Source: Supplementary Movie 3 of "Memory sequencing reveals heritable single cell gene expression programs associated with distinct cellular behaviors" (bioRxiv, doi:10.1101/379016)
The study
The authors ask how long differences in gene expression last in single cells of clonal cancer cell lines, and whether they matter for cell behaviour, including response to drugs.

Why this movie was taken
It belongs to the drug time-lapse. The cells are human WM989-A6-G3 melanoma cells with endogenous NGFR tagged by split mNeonGreen2 (NGFR-mNG2; fluorescence reports NGFR protein) and a nuclear marker, H2B-iRFP670. They were filmed in an IncuCyte in green, red and brightfield, 10x objective, every 2 h for 14.8 days. Vemurafenib (500 nM) was added after 5 days 4 h, near frame 63 if each frame is one time point; medium with drug was changed every 3 days. Single panel, headed "Tracked Cell Lineage L = 256 and 725"; the coloured dots appear to be tracking marks. The meaning of the dot colours and which channels make up the pale violet image are not stated. No clock or scale bar is visible.

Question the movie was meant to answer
How does a cell's NGFR-mNG2 level when vemurafenib is added relate to what it and its descendants do afterwards?

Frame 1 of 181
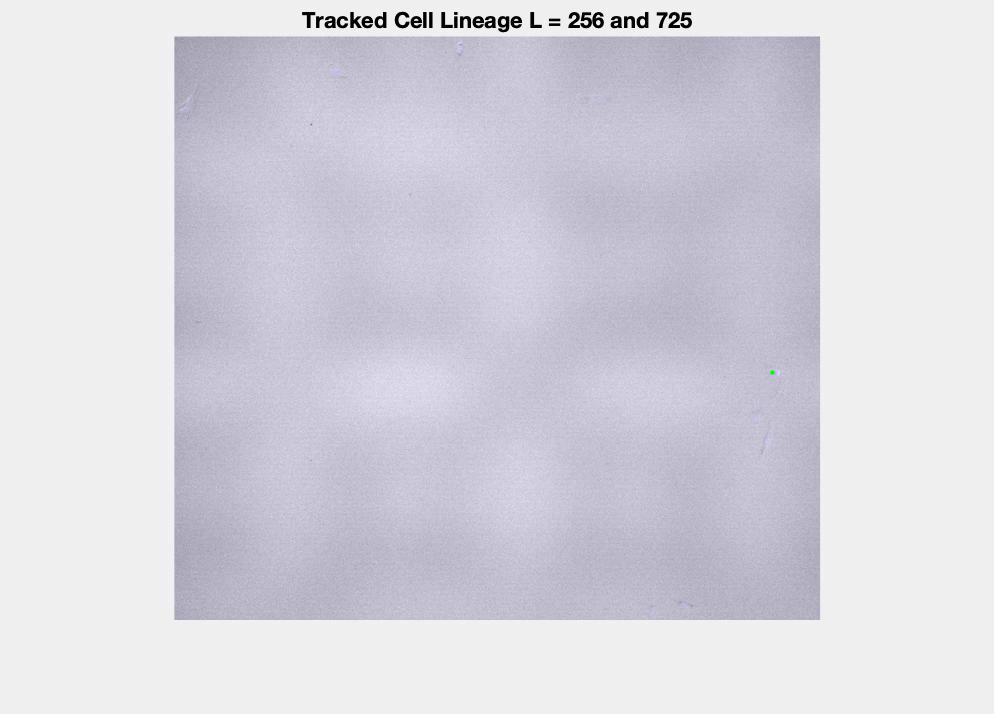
WM989 melanoma cells depend on mutant BRAF (V600E, known for this line), which keeps MEK and ERK active and drives cyclin D1 expression and division without growth-factor input. Vemurafenib blocks that kinase, so most cells are expected to arrest or die. In earlier work on this line, rare cells transiently expressing high levels of resistance markers, NGFR among them, were more likely to survive and found resistant colonies, although the cells are clonal. NGFR is a neural crest receptor at the cell surface, and its expression in melanoma usually accompanies a less differentiated state. The mNG2 tag reports how much NGFR protein a cell carries, and H2B-iRFP670 marks the nucleus so that mother and daughters can be linked. The experiment asks whether the NGFR level at drug addition, and its inheritance, predicts the family's fate.

At this point the cells are drug-free and very sparse: only a few faint bodies are scattered near the field's edges, some of them drawn out like spread, adherent melanoma cells. They have ample room to divide and little neighbour contact. Only one tracking mark is evident although two lineages are named, so the second founder may not be tracked yet. NGFR level cannot be judged here; the broad mottling is uneven background, not cells.

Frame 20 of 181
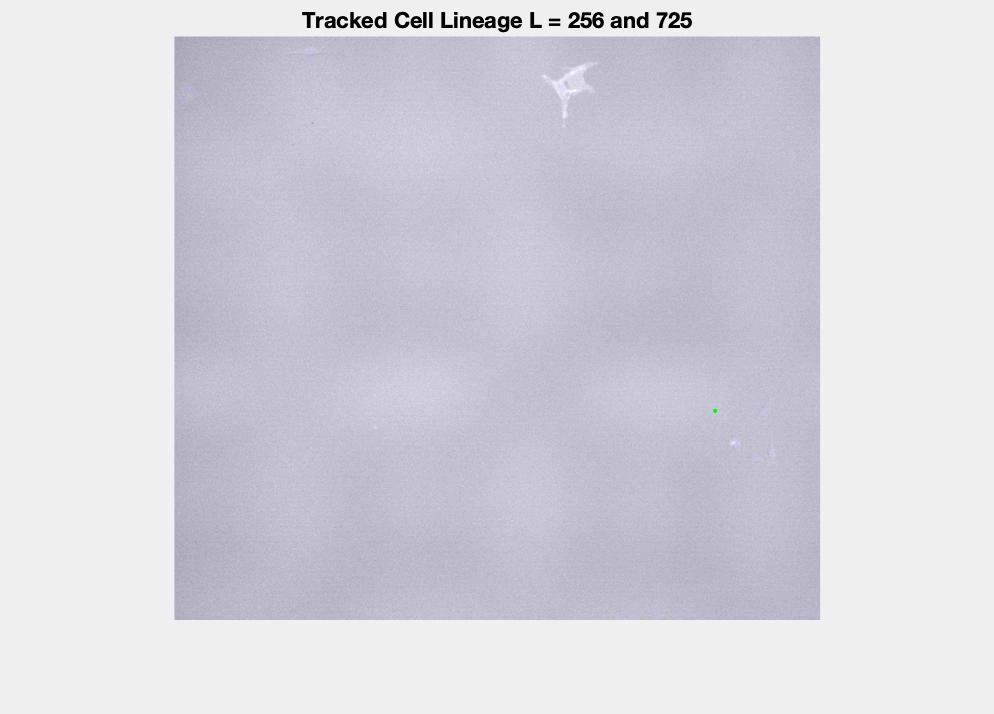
Without drug, two touching cells, probably sisters, are switching into a high-NGFR state together. Near the top of the field one faint flat cell at frame 1 gives way to two compact, adjacent bodies at frame 4, which fits a division just completed. They respread, a branched signal is visible over the pair by frame 10, and it rises about fivefold by frame 20, roughly 20 h later, when two bodies can be told apart. The signal fills the cell bodies and processes, which fits NGFR-mNG2 at the cell surface and not H2B-iRFP670. Because the cells stay spread while it rises, new protein accumulating is likelier than concentration by retraction, probably from a spontaneous rise in transcription. A shared predisposition from the mother would explain both sisters rising at once, though contact between them could too. Other cells remain faint, so the clone is already heterogeneous before vemurafenib.

These bright cells carry no tracking mark. Near the opposite edge, the single mark becomes two by frame 11, possibly daughters of a division or the second named founder. The pair moves close together, and only one mark is evident now; overlap, a lost track and cell loss cannot be separated.

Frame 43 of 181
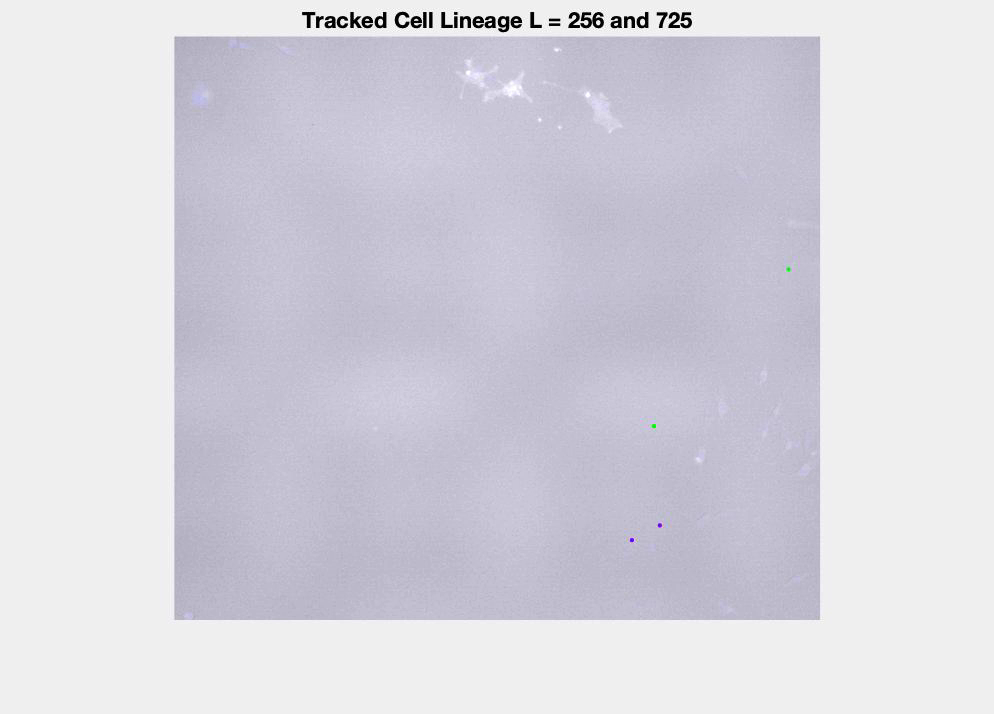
The NGFR-high state passes through cell division while the culture is still drug-free. The two bright cells stay linked, then separate, and the brighter one rounds into an intensely bright ball at frame 38, becomes bilobed at frame 39 and is two elongated bodies by frame 40, respreading as two branched cells by frame 43. Rounding, cleavage and respreading within about 4 h is mitosis, not death. Both daughters remain bright, as expected if surface NGFR is shared between them, probably with continued synthesis. The third bright cell, the probable sister of the one that divided, stays spread and dimmer. The small bright specks nearby may be membrane fragments shed by these motile cells.

The tracked families divide without comparable NGFR signal. A differently coloured mark appears at frame 23 and becomes an adjacent pair at frames 37 to 38, which then separates. This is probably the second founder, so the earlier pair was more likely daughters of the first. That first family reaches three marks, but only two remain from frame 40; the third goes missing well inside the field, so cell loss or a broken track is likelier than exit. More faint cells also populate that side, through division or immigration.

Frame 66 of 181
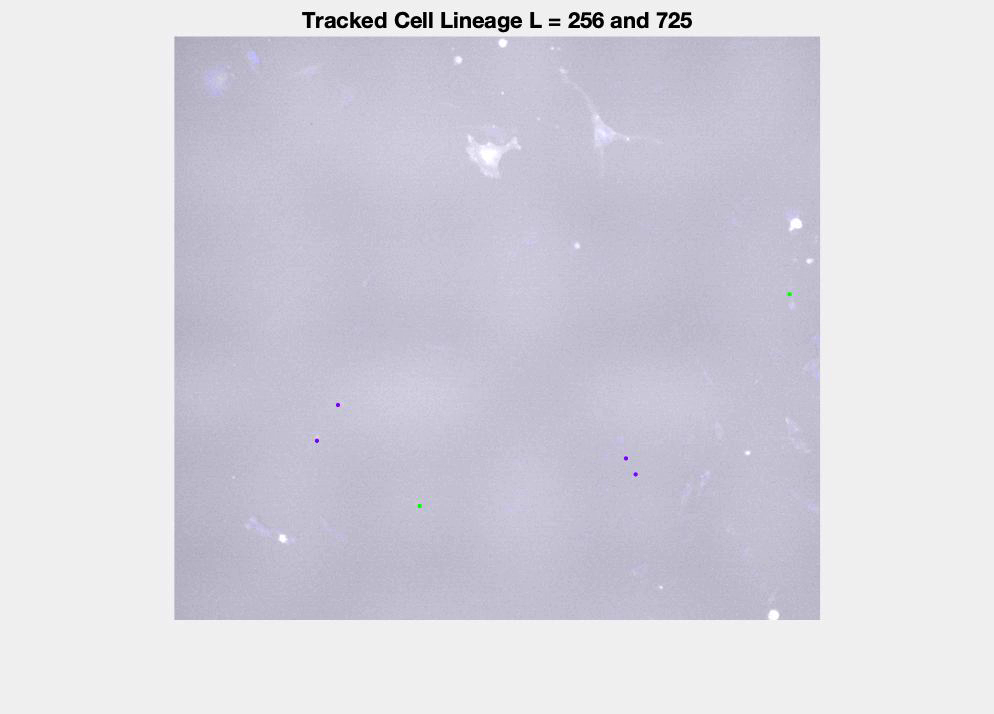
NGFR-high relatives are diverging while the low-signal families keep cycling. Of the two bright daughters born near frame 40, one rounds into a small ball at frame 53 and is followed by two dim, linked bodies with two nucleus-like spots by frames 55 to 57; their combined signal is roughly half that of the parent. This is probably a division after which NGFR falls, by lost synthesis or shed membrane. The other daughter rounds at frames 55, 57 and 58, respreads without a clear extra cell, and brightens to frame 66. The third bright cell rounds only at frame 48 and respreads as one, so rounding alone does not report division. The state therefore outlasts brief fluctuations in some relatives but not all.

The second tracked family divides again: the member that migrates far across the empty dish becomes a pair by frame 59, about 44 h after its birth, and its sister by frame 66, about 58 h. The first family forms pairs at frames 53 to 55 and 62 to 63, each soon a single mark, so loss and broken tracking remain open.

By frame count vemurafenib would have arrived about 6 h ago, but nothing resembling a medium exchange is visible near frame 63, so these cells may still be drug-free. New bright round bodies could be mitotic, dying or detached cells; some appear before frame 63.

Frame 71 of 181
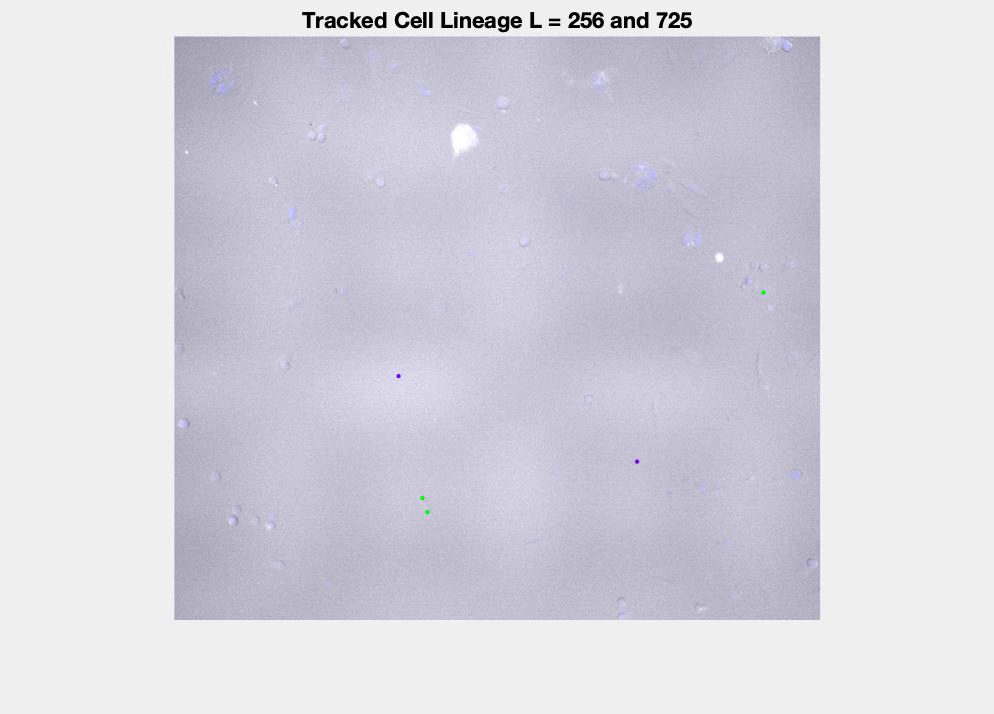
A sudden disturbance hits the culture between frames 70 and 71. Within one sampling interval many round cells appear across previously empty areas, including far from the resident cells, and several bright round bodies vanish. Division or vemurafenib killing cannot fill the field so fast; fluid exchange that lifts and redistributes loosely attached cells is likelier, probably drug addition or a medium change, with altered imaging perhaps exposing faint cells. Since no such disturbance occurred near frame 63, where frame count puts drug addition, vemurafenib may have arrived only now.

The brightest NGFR-high cell stays spread and motile through frame 70, then retracts into a compact body, still strongly positive. Mitosis, shear-induced retraction and early drug effects all fit. Its branched, dimmer neighbour can no longer be identified with confidence.

One first-family cell becomes an adjacent pair at frame 69 that persists, supporting division. The second family drops from four marks to three at frame 69, then two at the disturbance, where detachment, death or tracking failure could explain the loss.

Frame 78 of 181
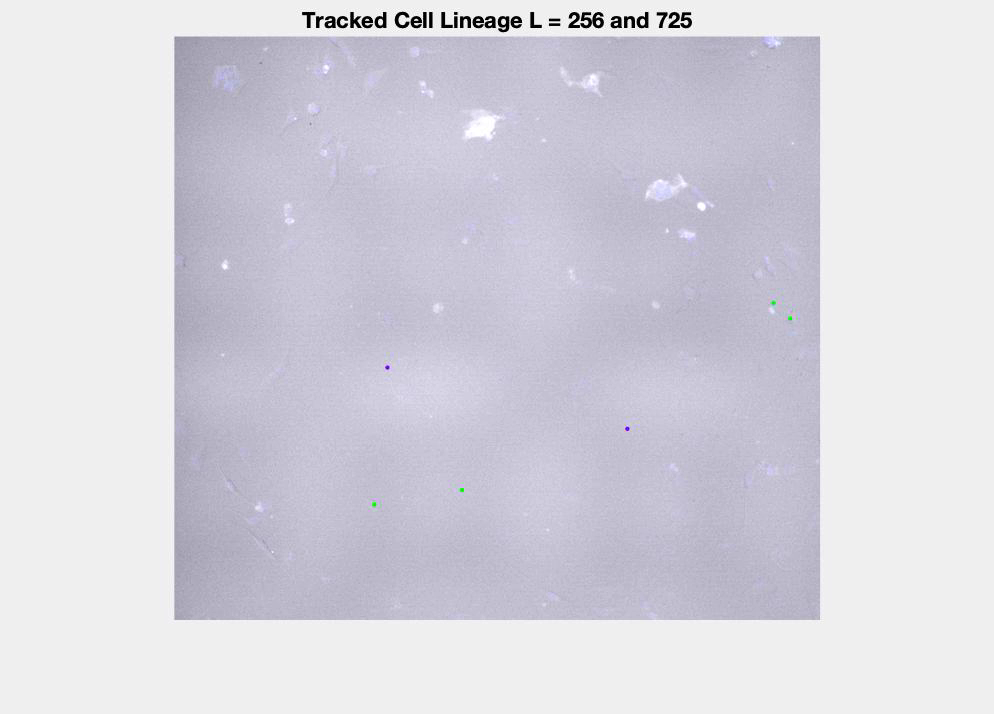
NGFR signal is rising in several cells that were dim after the disturbance, which fits an early adaptive response to vemurafenib if drug came at frame 71. Two large cells near the NGFR-high cell brighten from frame 73 through their margins, bodies and processes, about twelvefold and fourfold by frame 78, while the NGFR-high cell changes little, so this is not a general gain in brightness. Smaller cells follow. In another BRAF-mutant line, COLO858, vemurafenib raised NGFR mRNA about 15-fold, although a second line, MMACSF, lowered it [PMC5248573]. The brighter riser occupies a place that was empty at frame 70, so it was probably redeposited; reattachment or recovery from the exchange could also raise surface signal, and these cells are untracked.

The NGFR-high cell stays compact for about 8 h, then elongates and spreads by frame 78 without a visible daughter. That argues against ordinary mitosis and for reversible retraction. Elongated cells replace many of the round ones left by the disturbance, so some were viable and attached or respread.

The first family reaches four marks: its sisters separate, and an edge cell becomes a pair by frame 74, probably a division close to drug arrival. One second-family cell shows two adjacent marks at frame 77 but a single one at frame 78, so a very recent division is possible but not established.

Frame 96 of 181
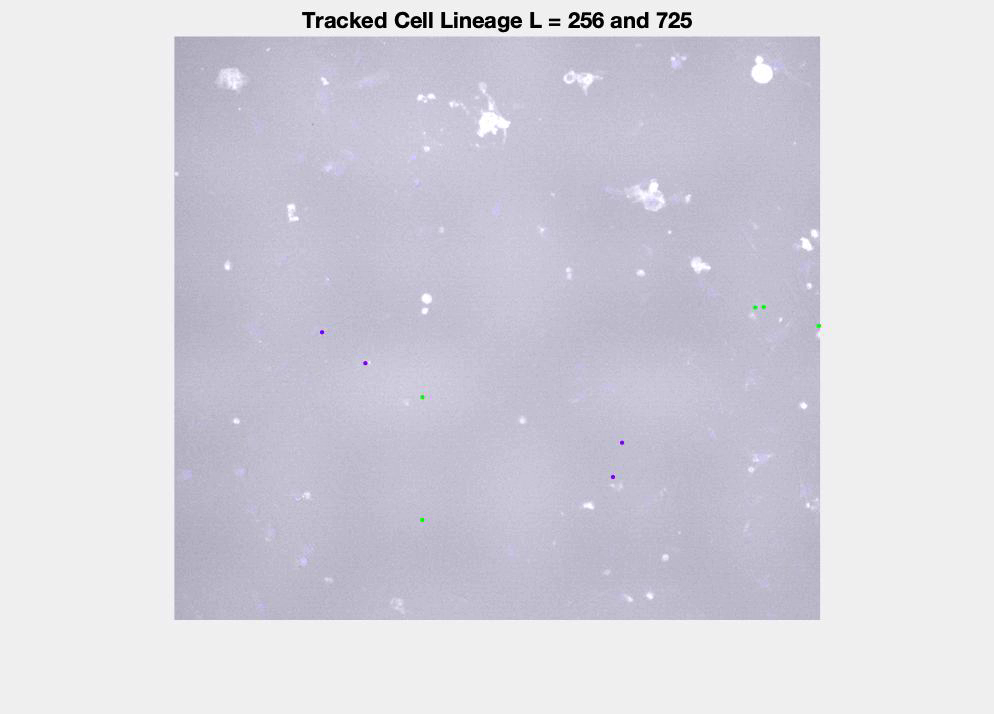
The tracked NGFR-low families are still completing divisions in what is probably early vemurafenib treatment, while survivors elsewhere hold or raise NGFR. Both second-family cells have become pairs by frame 81, roughly 30–38 h after their own apparent births, and all four daughters persist and separate. The first family gains a fifth mark by frame 87. These cells may have passed the restriction point before ERK output, and then cyclin D1, fell far enough. Neither family adds a mark afterward, but that is too short to prove arrest.

NGFR stays high for a day or more in the large untracked cells, and another near the dish region's far corner brightens, making transient reattachment a weaker explanation for the earlier rise. The NGFR-high cell spreads a broad lamella, then contracts by frame 90, leaving beaded processes; concentrated membrane may explain its renewed brightness. A newly bright cell stays round for about 24 h, too long for normal mitosis, so mitotic arrest or death is likelier. More small bright bodies also suggest death or shedding.

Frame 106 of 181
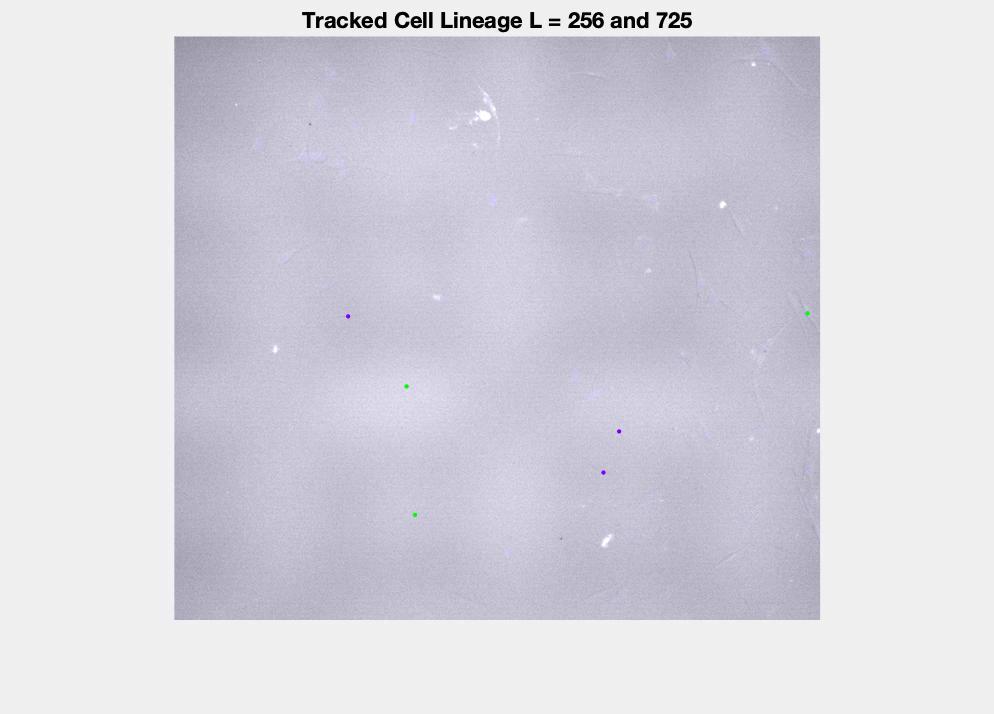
Vemurafenib-treated cells stop multiplying visibly, and a disturbance then removes most of the bright population. From frame 96 to 105 the large NGFR-positive cells hold their places while bright bodies persist or accumulate, and neither tracked family gains a mark, which fits G1 arrest without proving it. By frame 106 more than 90% of the bright area is gone, including the long-rounded bright cell and all three large cells that had gained NGFR after the previous disturbance. Those cells had become lobed and clumped, so drug-associated damage or weakened adhesion probably prepared their loss, and gaining NGFR did not guarantee retention. Medium exchange best explains such synchronous removal. At the site of the first NGFR-high cell only a small bright body with thin processes remains, with roughly a third of the previous bright area; it may be the contracted cell or a remnant of it. Changed contrast may also have dimmed some signal.

The first family falls from five marks to three when an adjacent pair disappears by frame 104, before the washout; the second falls from four to three by frame 106. Death or tracking failure could explain either.

This disturbance follows the earlier one by about 70 h, matching the three-day schedule, so drug may have started near frame 71; the divisions at frames 55–69 were then probably drug-free.

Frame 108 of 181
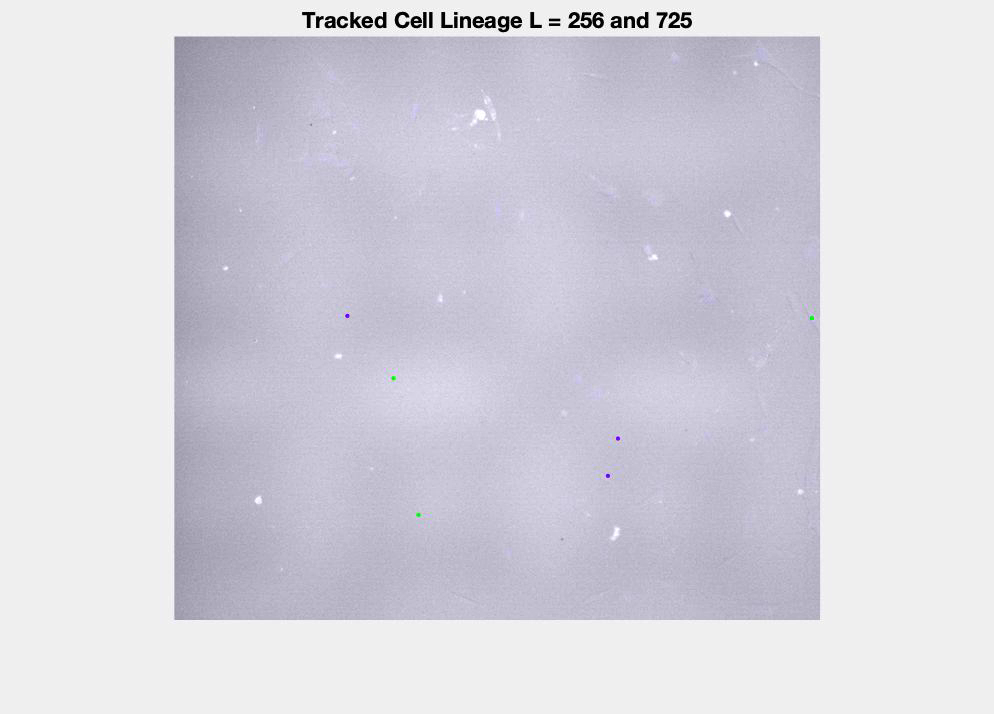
The culture is settling after the disturbance, and the adherent survivors look stable while loose material returns. Compact bright bodies appear within one 2 h interval in areas that were empty at frame 106. One is a large round body far from the NGFR-high cell, and others are small specks. A bright body already present also shifts abruptly toward a tracked cell by frame 108, while the tracked cells barely move. These bodies are probably dying cells or membrane fragments drifting and resettling, since building up that much NGFR-mNG2 from undetectable levels would normally take longer. Some of the earlier apparent loss may therefore have been displacement.

The NGFR-high cell keeps its bright body and thin processes, so it remains attached, though that does not prove long-term viability. Both tracked families hold three marks without obvious NGFR signal, so no further tracked loss or division follows the exchange. Four hours is too short to distinguish arrest from slow cycling.

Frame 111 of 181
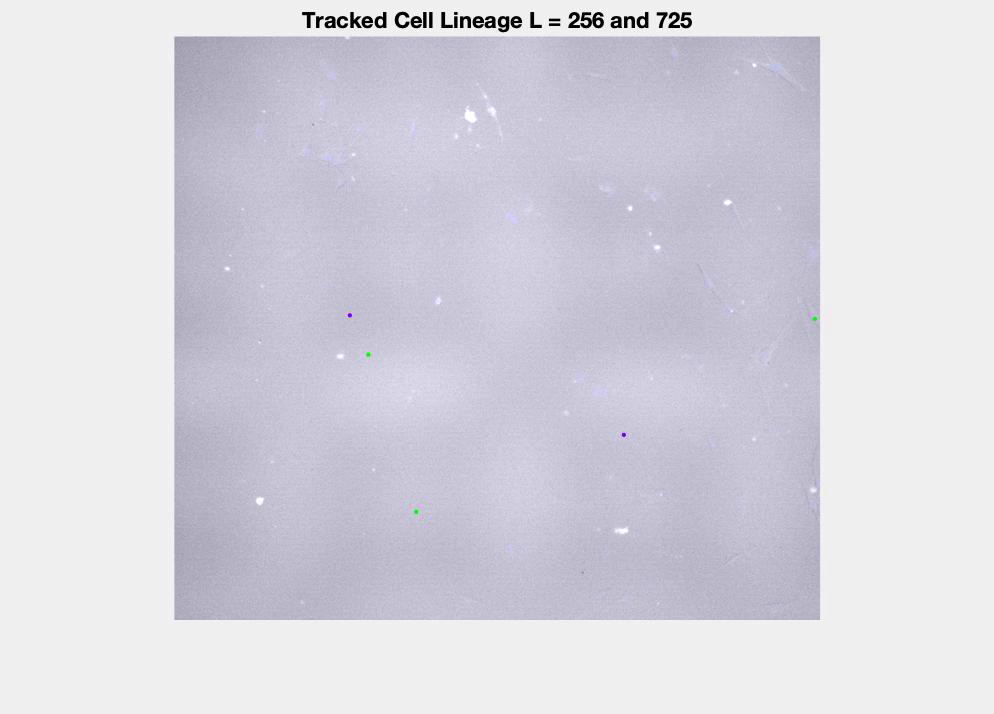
Vemurafenib-treated survivors remain motile while showing no division, so whatever holds back proliferation has not shut down the cytoskeleton. One tracked cell moves steadily in one direction over these 6 h, approaching a stationary bright body, and its family keeps all three marks. Actin-driven crawling does not require cell-cycle progress, so arrested cells can still migrate. The other family falls from three marks to two by frame 109. The lost cell's former neighbour barely moves, and no bright rounded corpse appears at the vacated place. Death with detachment is possible, but so is a dropped track. No culture-wide disturbance accompanies this loss.

The NGFR-high cell stays strongly positive but remodels: its compact body becomes irregular, some processes shrink to isolated bright specks, and a bright swelling grows on the neighbouring thin process. Retraction leaving membrane fragments fits, as does early degeneration. Several resettled bright bodies now hold position, so drift has largely stopped, though this does not establish that they are alive.

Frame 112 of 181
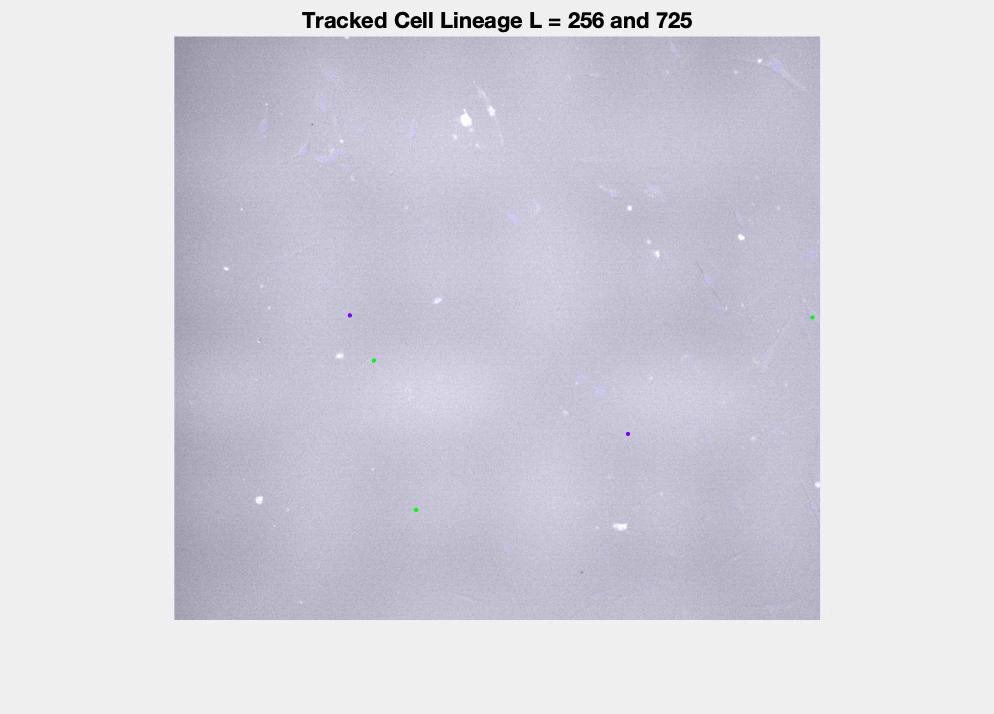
Over this 2 h interval the vemurafenib-treated survivors keep moving, with no visible change in NGFR state or cell number. Both tracked families keep their marks, three and two, so neither division nor further loss is evident. The tracked cell next to the stationary bright body shifts slightly away from it, which suggests ordinary wandering rather than attraction to that body.

The NGFR-high cell rounds its ragged outline into a smoother teardrop and stays strongly positive, while the swelling on the neighbouring process holds its position and brightness. That suits continued actomyosin-driven retraction; the cell has not broken up, but one interval cannot exclude slow degeneration. Dim cells nearby look better defined, though a focus change could do this without new NGFR.

One compact bright body on the far side appears to jump several cell widths, as loosely attached material would, so my statement that drift had largely stopped was slightly too strong.

